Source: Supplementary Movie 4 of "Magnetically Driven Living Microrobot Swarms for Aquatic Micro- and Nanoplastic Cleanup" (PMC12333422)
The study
The authors use living magnetotactic bacteria, Magnetospirillum magneticum strain AMB-1 ("MTB biobots"), which swim with flagella and carry internal chains of magnetite. They steer the bacteria with external magnetic fields and test them against micro- and nanoplastics in water.

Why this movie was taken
To watch bacteria and model microplastics together under the microscope. Bacteria (spiral cells, about 3 µm by 0.3 µm) were driven by a rotating magnetic field while 1 µm amine-modified, positively charged polystyrene (PS) particles were added. The removal tests used an X–Z rotating field at 5 mT and 0.5 Hz; the settings for this movie are not stated. Single panel, inverted optical microscope, 50× objective. The particles are fluorescently labelled, but the view appears to be transmitted light, so colours are not marker signals. The yellow line is a tracking overlay, which the matching figure describes as the path of a PS particle. The movie opens with a title card. Footage is labelled "Real time"; no clock is printed. Scale bar 10 µm.

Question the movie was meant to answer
How does a PS particle move among magnetically driven bacteria, and do the two interact?

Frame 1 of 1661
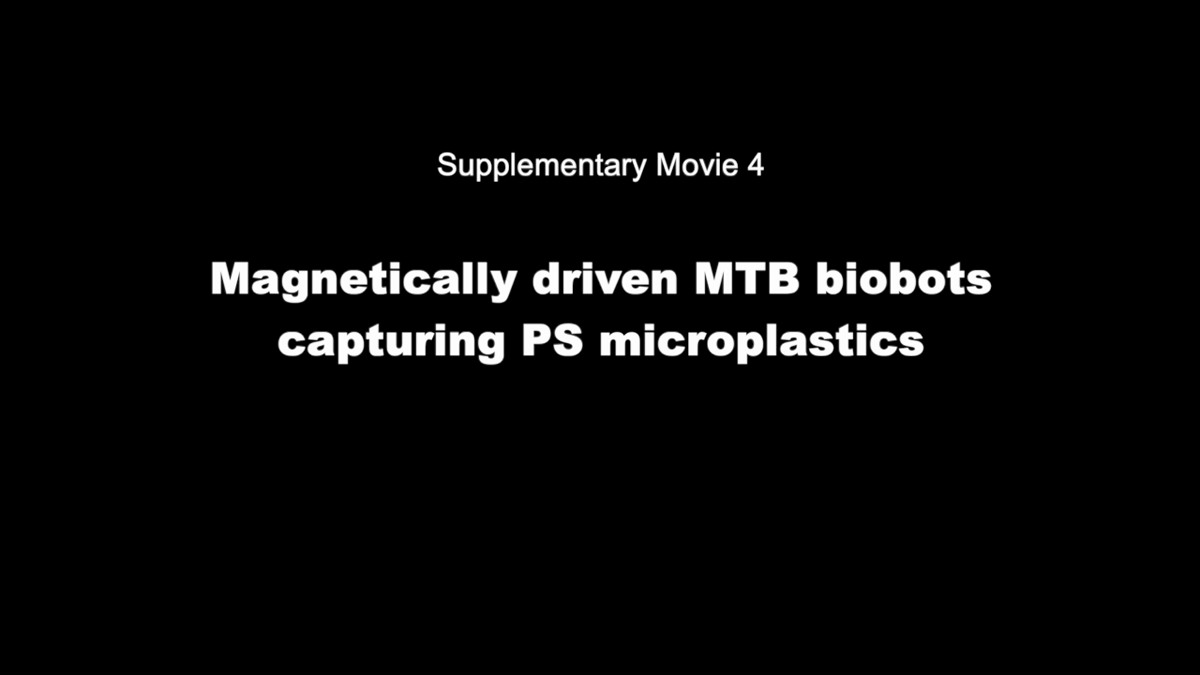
The system is a suspension of Magnetospirillum magneticum AMB-1, a spiral freshwater bacterium, mixed with 1 µm polystyrene spheres. From other work, each cell builds magnetite crystals inside membrane vesicles, the magnetosomes, and the actin-like protein MamK and the connector MamJ help hold them in a chain along the cell axis. The chain acts as a compass needle: a field exerts torque on it and turns the whole cell, but a uniform field does not pull the cell along. Thrust comes from a rotary flagellum at each pole, powered by ion flow across the membrane. In a rotating field, a cell should therefore keep swimming while its heading is turned, or tumble along a nearby surface.

The beads have no motor, so alone they should only diffuse or drift with the fluid. Their amine groups are positively charged and Gram-negative envelopes are usually negative, so electrostatic attachment is plausible. The experiment asks whether bacteria bind and carry a bead, or merely bump it or stir the water around it.

No cell or bead is visible yet, because the movie opens on its title card. Its word "capturing" is the authors' claim; sustained contact and shared movement would be needed to support it.

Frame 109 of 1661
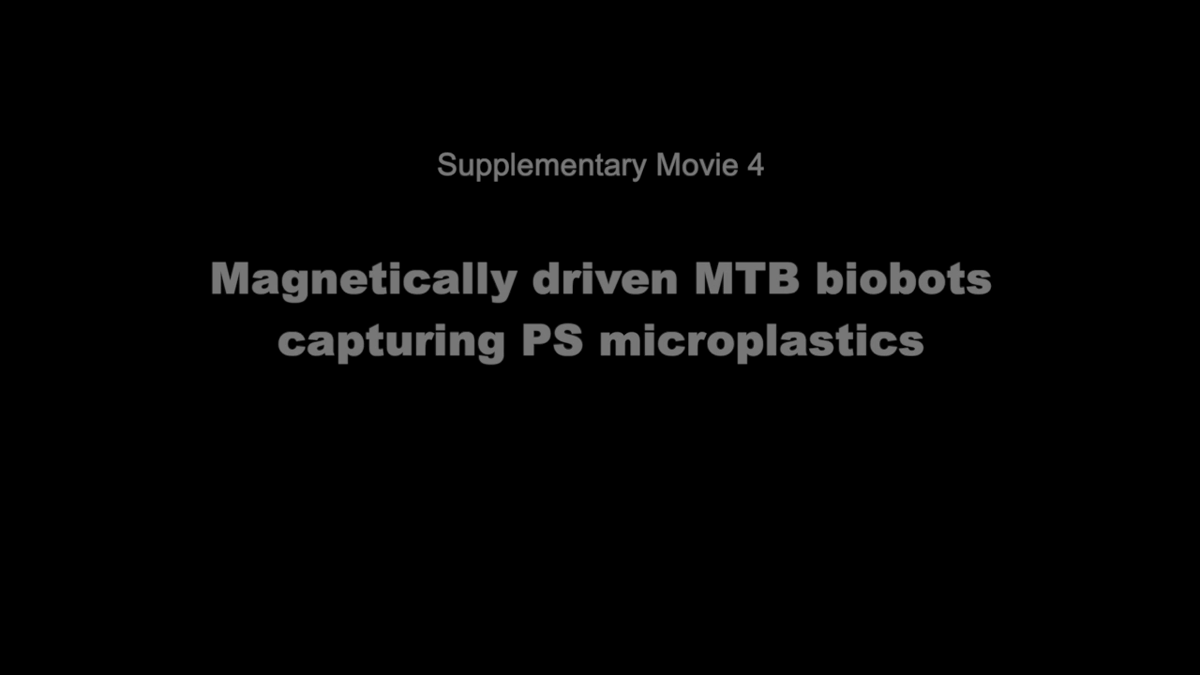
The bacteria and beads are still out of view: the title card is only fading, so this interval says nothing about swimming, field response or bead attachment, and the stretch cannot be counted as time in the experiment.

When the suspension appears, the useful comparison will be between a bead alone and a bead near cells. From physics, a free 1 µm sphere in water near room temperature diffuses roughly 1 µm in a second in the image plane, with no preferred direction, so a short, jagged path would need no bacteria at all. A bead bound to a swimming or field-turned cell should instead keep its heading for longer, or turn in step with that cell. Beads that all drift together would point to bulk flow.

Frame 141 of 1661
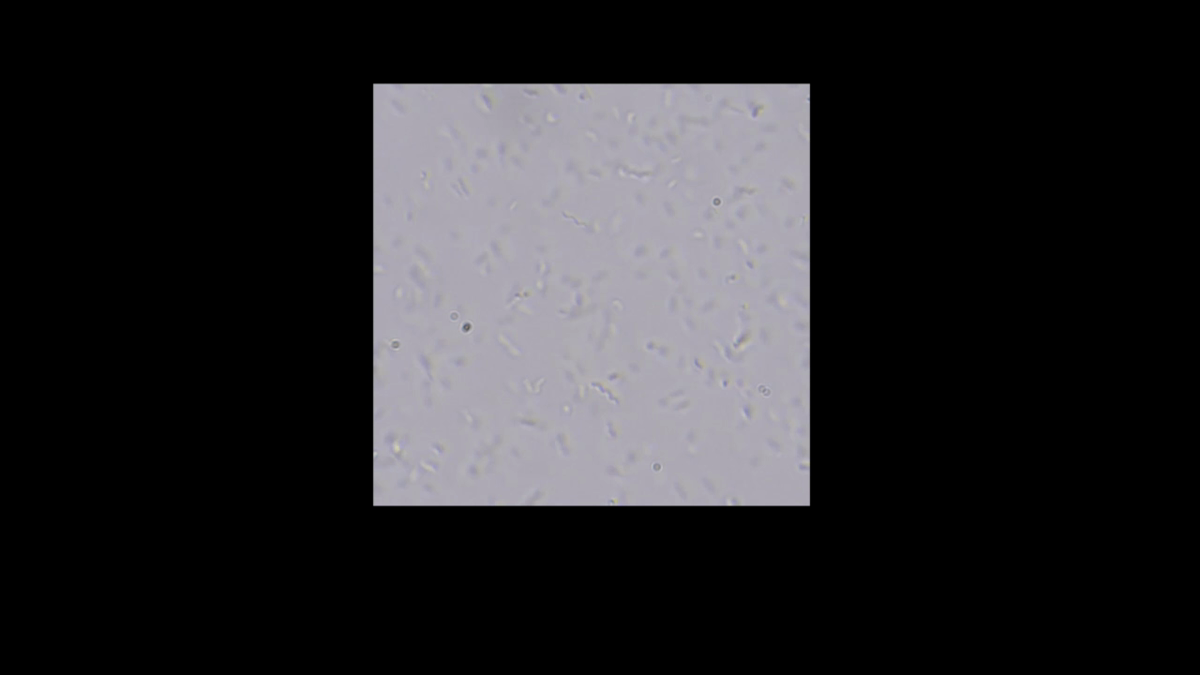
The bacteria come into view, with AMB-1 cells spread through the depth of the fluid and only a few in the focal plane. The sharpest cells show several regular turns of the spiral body. In swimming spirilla, the flagella turn one way and the body counter-rotates, so this helical shape may add to thrust.

The cells do not share one heading: several lie along similar diagonals, but others cross them or look short, probably because they tilt out of the plane. A strong steady field in this plane should align the magnetosome chains more uniformly. A field turning through depth, weak or variable chains, or no field yet could all give this mix, and one view cannot separate them or show swimming.

No polystyrene sphere can be identified yet. The few crisp round rings, two of them almost touching, differ from the cells but lack the bright centre expected of a sphere; they could as well be marks on the glass or in the optics as beads. So this view shows cells, and no capture.

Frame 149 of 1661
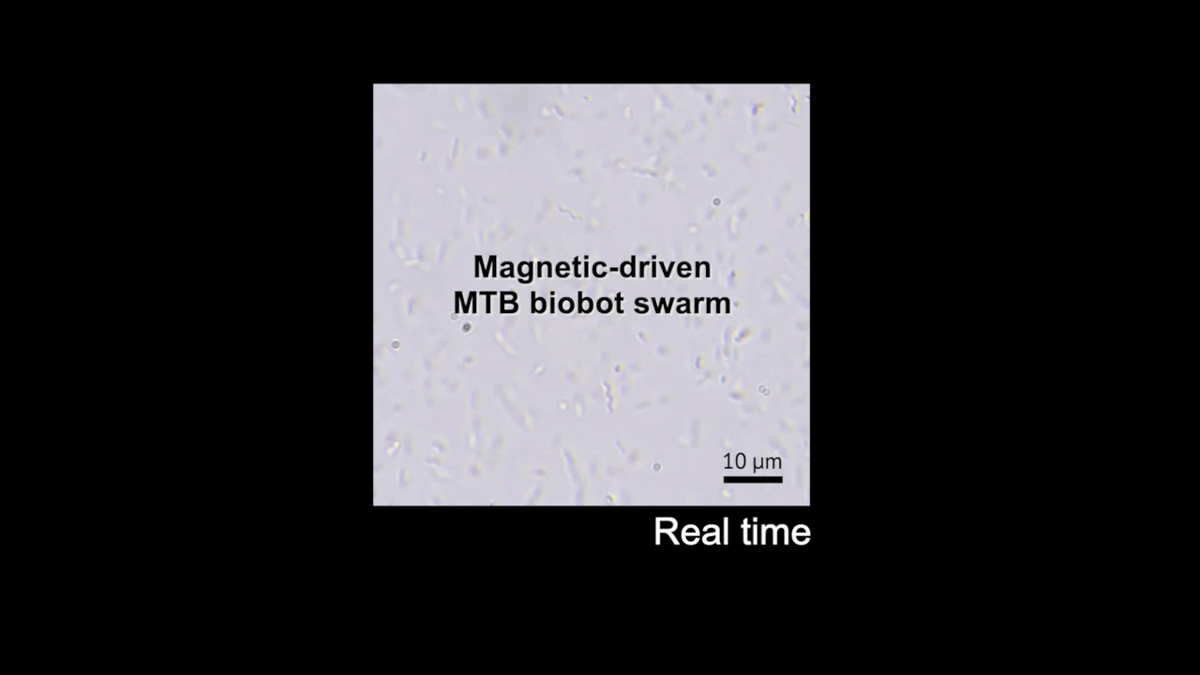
Individual cells are now moving, each in its own way. The sharp spiral cell in the lower centre swings through roughly 45°, clockwise from diagonal to nearly upright, while its midpoint barely shifts. It keeps its length and focus, so it turns within the image plane rather than tipping through depth. Torque on its magnetosome chain could do this, but flagellar activity or contact with the glass could too. A second spiral cell above it keeps its heading and slips about 1–2 µm along its long axis, as expected for swimming. The shared axis of the neighbours changes little over these few frames, which argues against a uniform response here, although chain strength and surface drag may differ. The "magnetic-driven" caption is not proof of field control.

The crisp rings, including the touching pair, do not move at all. Free 1 µm spheres should jitter visibly, so these are probably fixed marks on the glass or in the optics. They cannot be used to judge flow, and nothing here shows beads or bacterial transport.

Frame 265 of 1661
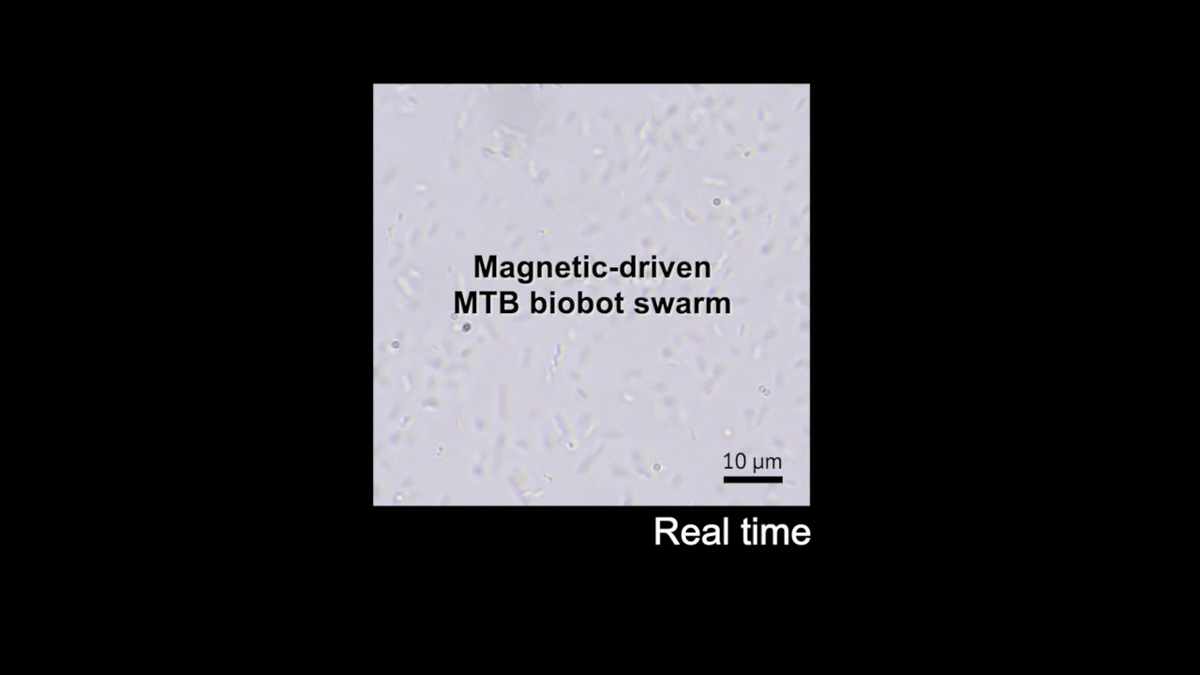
The bacteria now behave as field-driven rotors that are also swimming. What appears to be the same sharp spiral cell turns repeatedly clockwise within the image plane, and its centre loops over several µm while drifting about 11 µm overall. The population turns with it: the cells' common axis rotates steadily clockwise, one full turn about every 56 frames, or about 0.5 Hz if playback is 30 frames per second. A field torque on each magnetosome chain would explain this shared turning, and turning the thrust direction bends a straight swim into a circle. The drift could be uneven swimming or flow.

Not every cell follows. The alignment of the group also weakens twice per turn, which a tilted or uneven rotating field could cause, though another orientation bias in the view might as well. Because the axis passes through all directions in the image, the field probably rotates largely in this plane, unlike an X–Z field if Z is depth.

The crisp rings stay exactly in place, consistent with fixed marks, so no polystyrene sphere and no capture are seen here.

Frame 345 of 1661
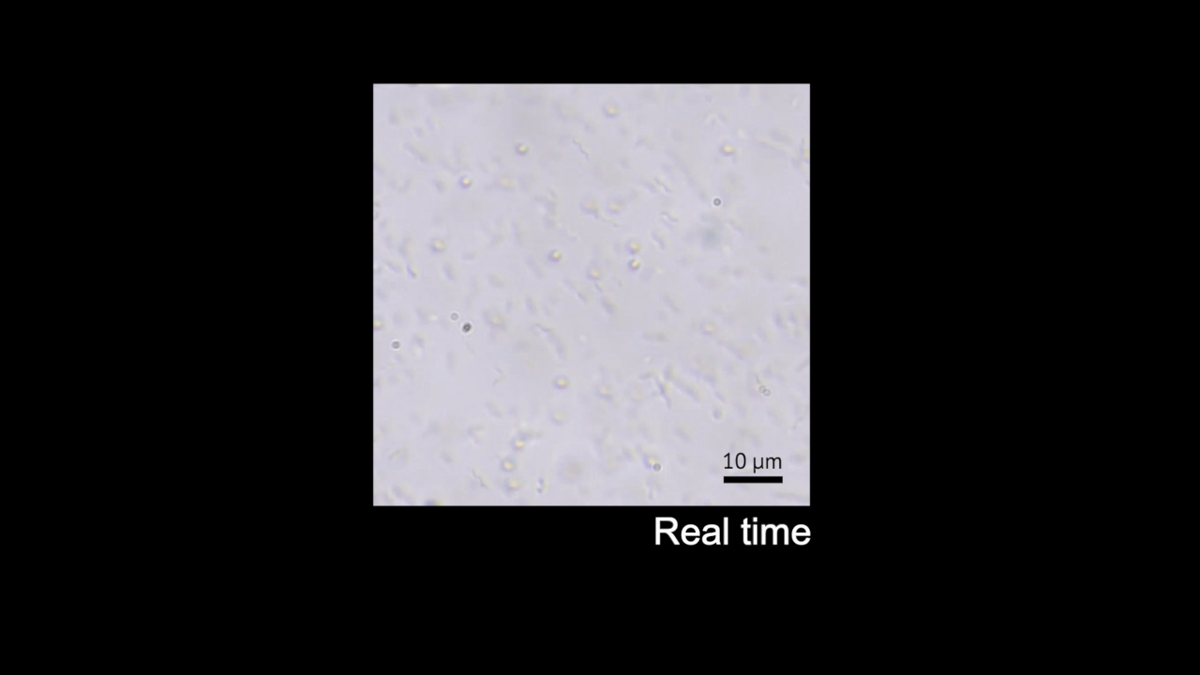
The AMB-1 cells now share the water with what are probably the added polystyrene beads. The movie cuts to a new scene, and in the first few moving frames after the cut no beads can be seen; within about six frames roughly a dozen round, bright-centred bodies come into view, mostly out of focus. The beads therefore seem to arrive in this field, by flow or by change of focus, before the image is held. The stillness that follows under the addition caption is that held image, not stalled swimming.

The crisp rings, including the touching pair, keep exactly the same places across the cut, which supports reading them as marks in the optics or on the glass rather than beads.

Most elongated cells lie along one diagonal in the held image, and when motion resumes that shared axis looks steeper. Common turning fits field torque on their magnetosome chains better than independent swimming would. A small cluster of crossed cells stays near its place, perhaps entangled or stuck.

Several beads lie near cells, but many are out of focus, so neither contact nor shared movement is shown yet.

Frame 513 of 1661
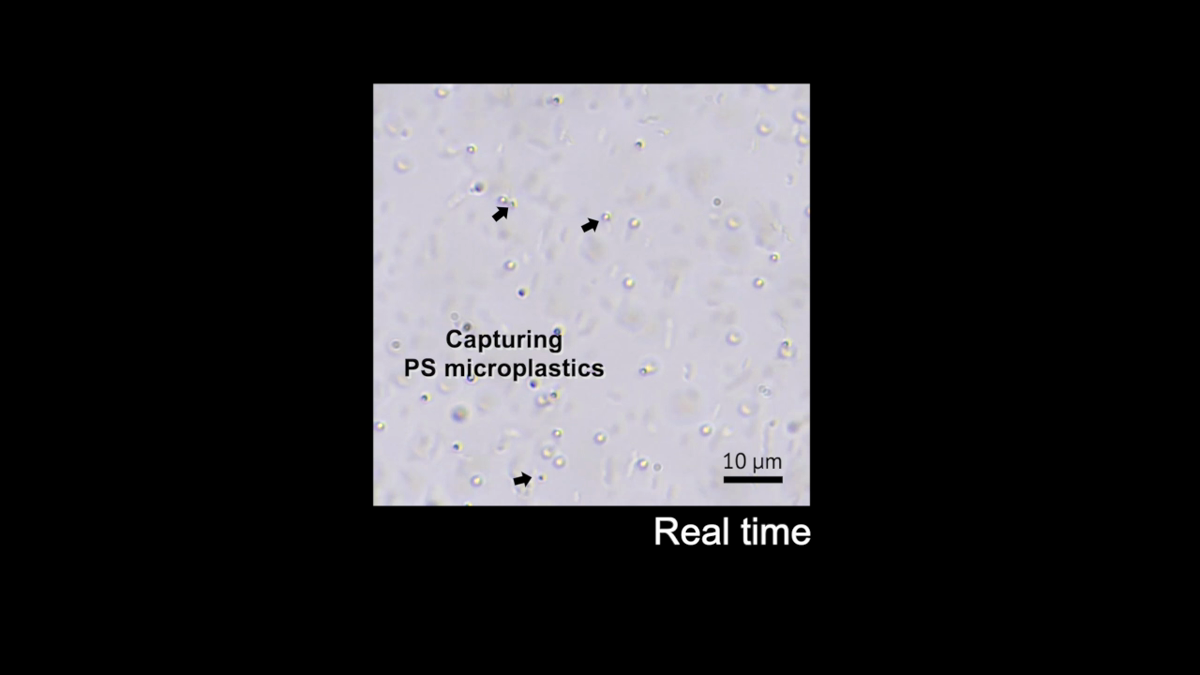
The suspension is now moving as a whole, carrying many more polystyrene beads into view among bacteria that keep turning. Most beads travel the same way side by side, at roughly 10 µm per second at first and 6–7 µm per second later if playback is about 30 frames per second, too steadily and in too uniform a direction for diffusion alone. Bulk flow, probably left by the addition, is the simplest cause. Beads moving at different speeds would fit different depths in a sheared flow. The AMB-1 cells meanwhile turn clockwise together through more than two turns, consistent with field torque on their magnetosome chains.

One bead departs from this drift. It is later marked by the second of three capture arrows, and it advances on a wavy path, dipping, climbing several µm and dipping again. A thin, cell-like tail is visible beside it in many frames and swings clockwise around it from one side to the other and back, in about one field cycle. That is the first sign that a cell may be attached and pushing, although the tail is faint. The other two arrowed beads have so far drifted much like their neighbours, or merely passed close to other beads.

The shorter final displacement of many beads reflects a held image under the caption, not bacterial braking.

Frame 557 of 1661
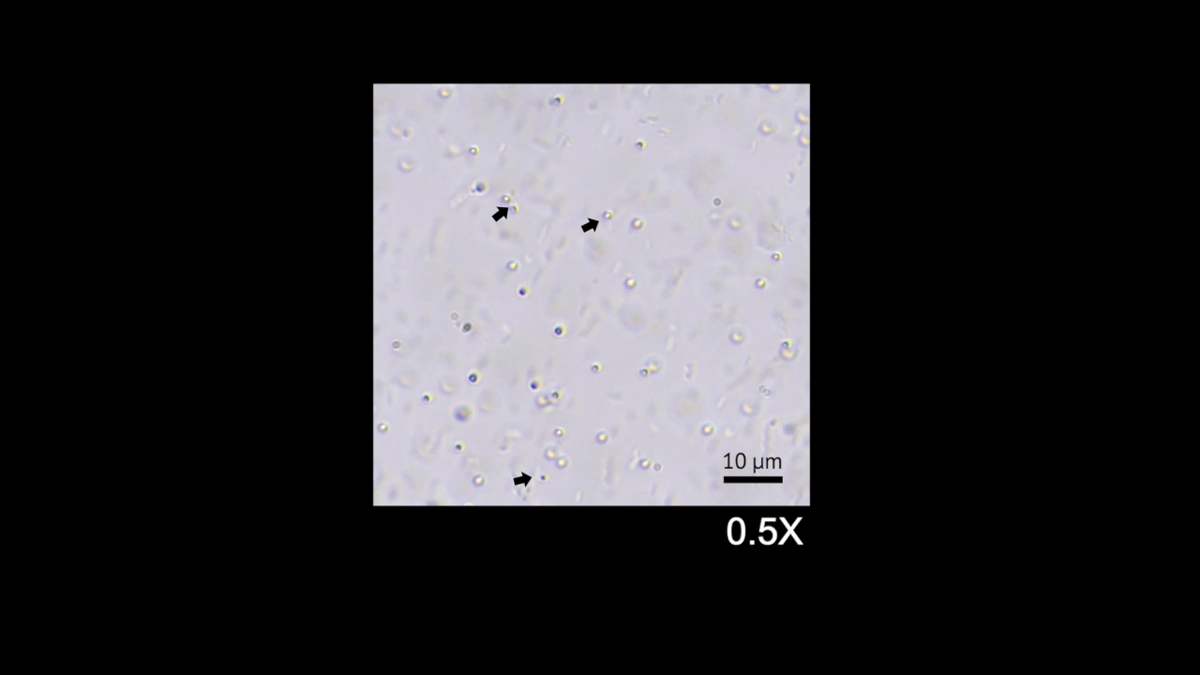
The bacteria and beads have barely moved on. The image is held through most of the interval, so it shows neither capture nor stalled swimming, and motion resumes only in the last few frames, now at half speed. Most polystyrene beads, arrowed or not, then shift the same way by roughly 0.3–0.5 µm, while the fixed marks stay put. This shared drift still fits bulk flow. In-focus AMB-1 cells stay near upright with slight tilts, as expected from a slow field turn over so short a time.

The upper left arrow marks two adjoining bodies, both with the bright centre of a bead, whose joining line seems to tilt as they drift. They came together only just before the image was held, so they may be two beads passing each other at different depths rather than a bound pair; the change is too small to choose. Attachment to a bacterium would be supported if one of them keeps a cell at its side that turns with the field, at roughly one turn per 112 frames at half speed if the field still cycles as before.

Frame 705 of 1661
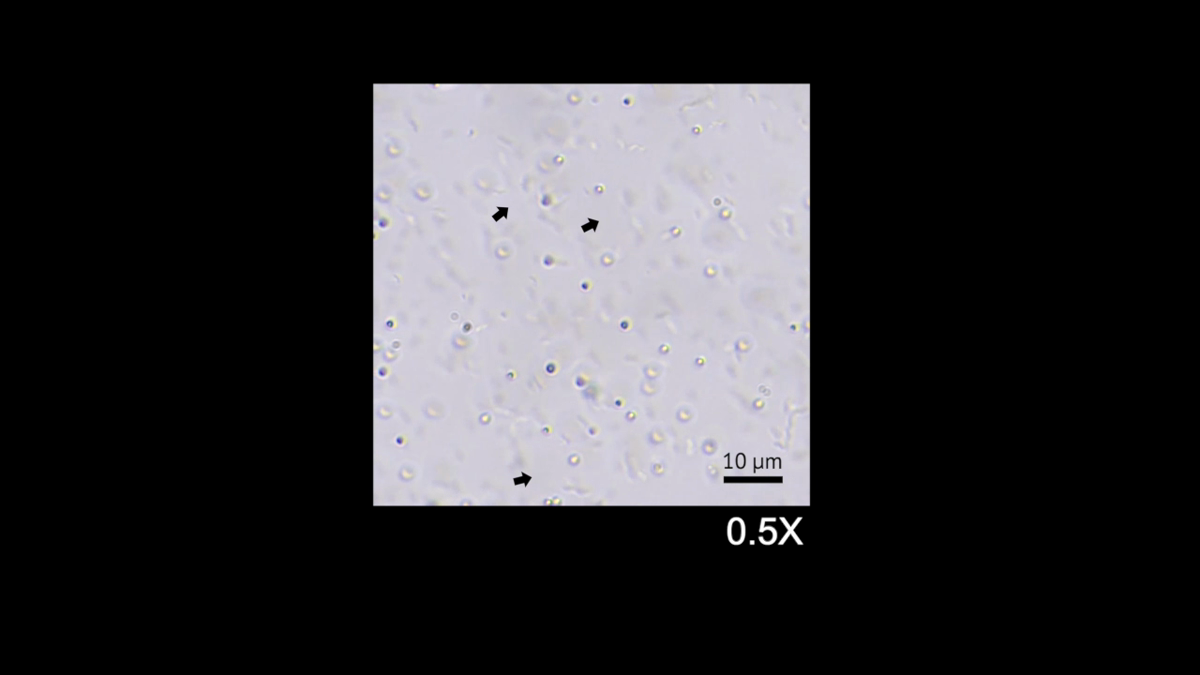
AMB-1 cells now seem to be carrying all three arrowed polystyrene beads. The upper-left pair separates, so it was two beads passing. One drifts on with its neighbours; the other moves down and back, curves upward, crosses quickly alongside a large bead, then turns down and back again. After subtracting the shared drift, its clockwise loop is about 10 µm across and takes roughly 115–120 frames, close to the field cycle of about 112 frames at half speed. A thin, cell-like streak trails the bead for most of the loop, suggesting that the flagella push from behind while torque on the magnetosome chain keeps turning the heading.

The second arrowed bead follows a path with a sharp cusp, and the short tail on it swings clockwise from below, over the top and back to below in about 126 frames. The third is carried round a similar clockwise path, first forward and down, then back, up past another bead, and forward again, with a streak behind it where it is sharp enough to see.

Flow would not single out these three beads, and diffusion would not trace such regular curves. Charge attraction may hold bead and cell together, but pushing contact alone could suffice.

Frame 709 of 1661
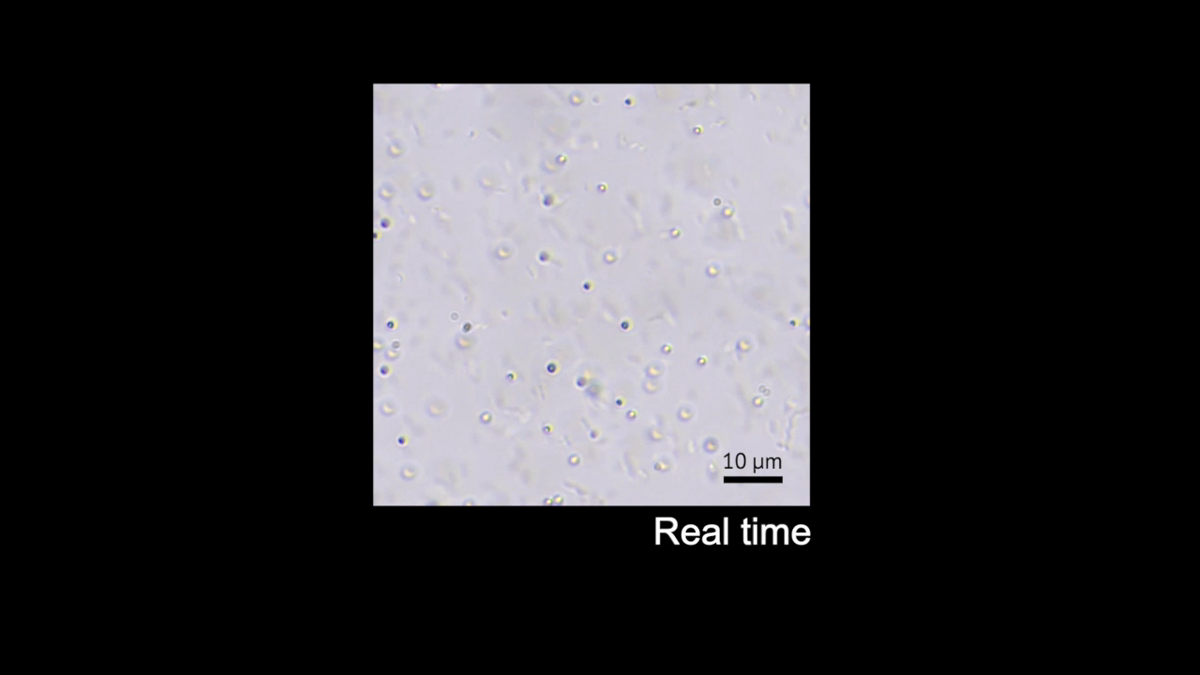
At least two polystyrene beads move differently from the water around them, strengthening the case that AMB-1 cells push them. Near mid-field, the first looping bead shifts about 0.8 µm left and slightly up while most beads drift a few tenths of a micrometre right and up. Its cell-like streak lies on the opposite side and swings clockwise as the bead's heading turns. Lower down, the third arrowed bead moves about 0.6 µm down, also away from its streak.

The two streaks lie within about 40° of the same diagonal but on opposite sides of their beads, so the beads travel roughly 145° apart. That fits the magnetic field setting the cells' axis while their flagella choose which way they swim along it; AMB-1 has flagella at both ends and can swim in either direction (PMC10016748). A different lag behind the turning field could account for the part of the angle that is not a clean reversal. A magnetic pull on all cells would not produce such divergent motion.

Playback returns to real time here, so faster motion afterward need not mean stronger swimming. Four frames are too few to show lasting attachment.

